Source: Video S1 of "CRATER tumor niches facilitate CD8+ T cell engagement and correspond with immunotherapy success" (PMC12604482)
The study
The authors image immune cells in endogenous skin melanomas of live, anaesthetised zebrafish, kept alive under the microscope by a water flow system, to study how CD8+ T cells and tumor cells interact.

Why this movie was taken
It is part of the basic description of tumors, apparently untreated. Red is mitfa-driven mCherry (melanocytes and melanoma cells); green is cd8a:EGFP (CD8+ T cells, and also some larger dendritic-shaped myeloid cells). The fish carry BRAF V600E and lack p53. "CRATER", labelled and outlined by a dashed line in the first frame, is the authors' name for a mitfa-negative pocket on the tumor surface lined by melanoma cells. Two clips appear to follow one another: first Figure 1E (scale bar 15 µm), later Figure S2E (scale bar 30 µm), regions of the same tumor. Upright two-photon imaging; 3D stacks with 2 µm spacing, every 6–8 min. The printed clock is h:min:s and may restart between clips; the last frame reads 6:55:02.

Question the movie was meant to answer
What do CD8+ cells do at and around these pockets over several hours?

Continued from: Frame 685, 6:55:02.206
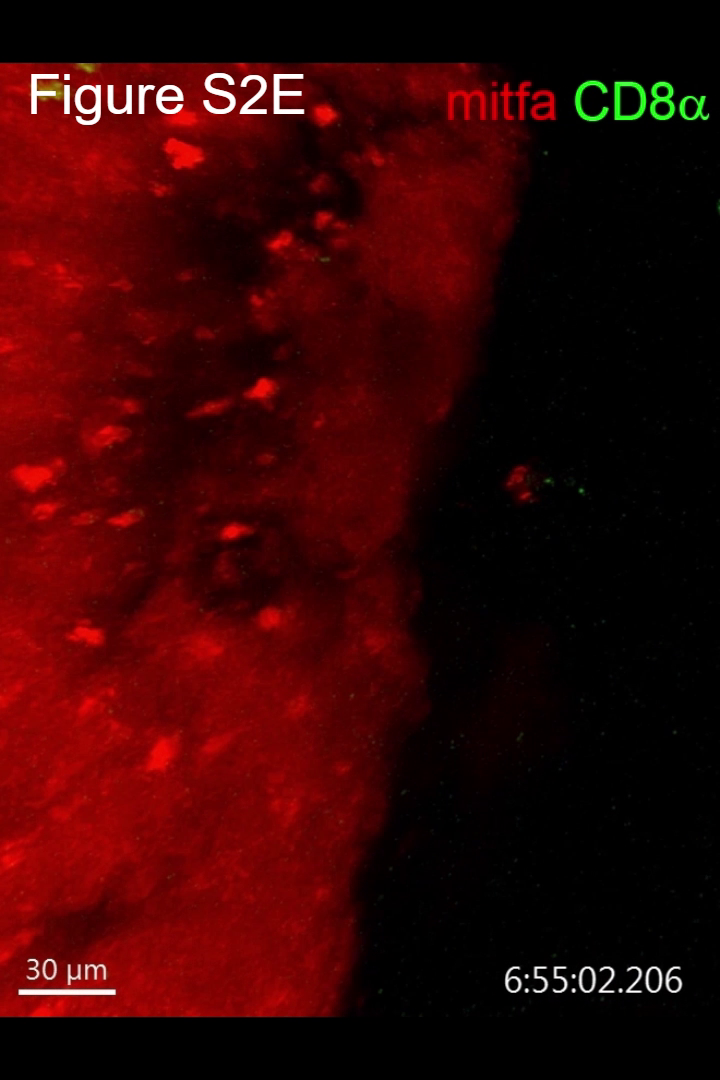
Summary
Melanoma cells form a nearly continuous mass broken by mitfa-negative pockets, where CD8+ cells can touch the tumor cells lining them. In other systems, antigen recognition slows T cells and holds them at their targets. In the first clip, one rounded CD8+ cell sits at a pocket about 30 µm wide and stays within about 4 µm of its starting place for some six hours, while the tissue around it drifts tens of micrometres. Its EGFP is steady until about 1:35, falls to roughly half by 3:00, and is too faint to follow by 7:03. In the second clip, a CD8+ cell and a weaker EGFP-positive neighbour stay inside a pocket about 200 µm long for roughly three hours, wandering slowly. They then cross its inner border by 3:43, in a run of about 22 µm in 16 minutes, and go on into or over adjoining melanoma by 6:55. The mCherry-bright bodies around both pockets keep changing shape and place. The pockets and surrounding tumor persist, with no visible killing.

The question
The movie answers this partly. CD8+ cells linger in or at these pockets for hours: 0:00 to 5:51 shows this in the first clip, with almost no movement relative to the tissue, and 0:00 to 2:55 in the second, with slow wandering. Residence is not necessarily permanent, since the second clip's pair crosses the inner border by 3:43 and does not return by 6:55. Contact with lining melanoma cells is plausible, and contacts with mCherry-bright bodies look changeable. Antigen recognition, killing and the cause of retention are not shown. With only a few CD8+ cells, drifting tissue and uncertain depth, the movie cannot establish whether pockets hold CD8+ cells longer than other tumor regions.

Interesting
First, the mCherry-bright bodies round up, stretch and cross pocket borders. They could be motile pigment cells, detached melanoma cells or phagocytes carrying tumor material. I am fairly sure some are motile. Similar compact bodies in another of the study's movies, with an mpeg macrophage reporter, lack that reporter, which favours melanoma or pigment cells there; identity in this tumor is untested. The same reporter with photoconverted tumor cells would settle it.

Second, the two EGFP patches leave the large pocket together, staying about 10–15 µm apart. They could be two T cells following a shared cue or path, or one branched cell. I moderately favour two, as does the authors' plural label; membrane and nuclear labels with faster imaging would decide, and blocking chemokine receptors could test a shared cue.

Third, the parked cell's EGFP fades over five hours while EGFP at the tumor margin holds steady, so general bleaching is unlikely. The pocket also loses contrast in the later hours, which fits sinking out of plane; flattening or death remain possible. Confidence is low. Deeper stacks and a caspase reporter would test these. Nearby, an elongated EGFP-positive cell loses its mCherry-bright end; a pH-sensitive tumor label would show whether that was digested tumor material.

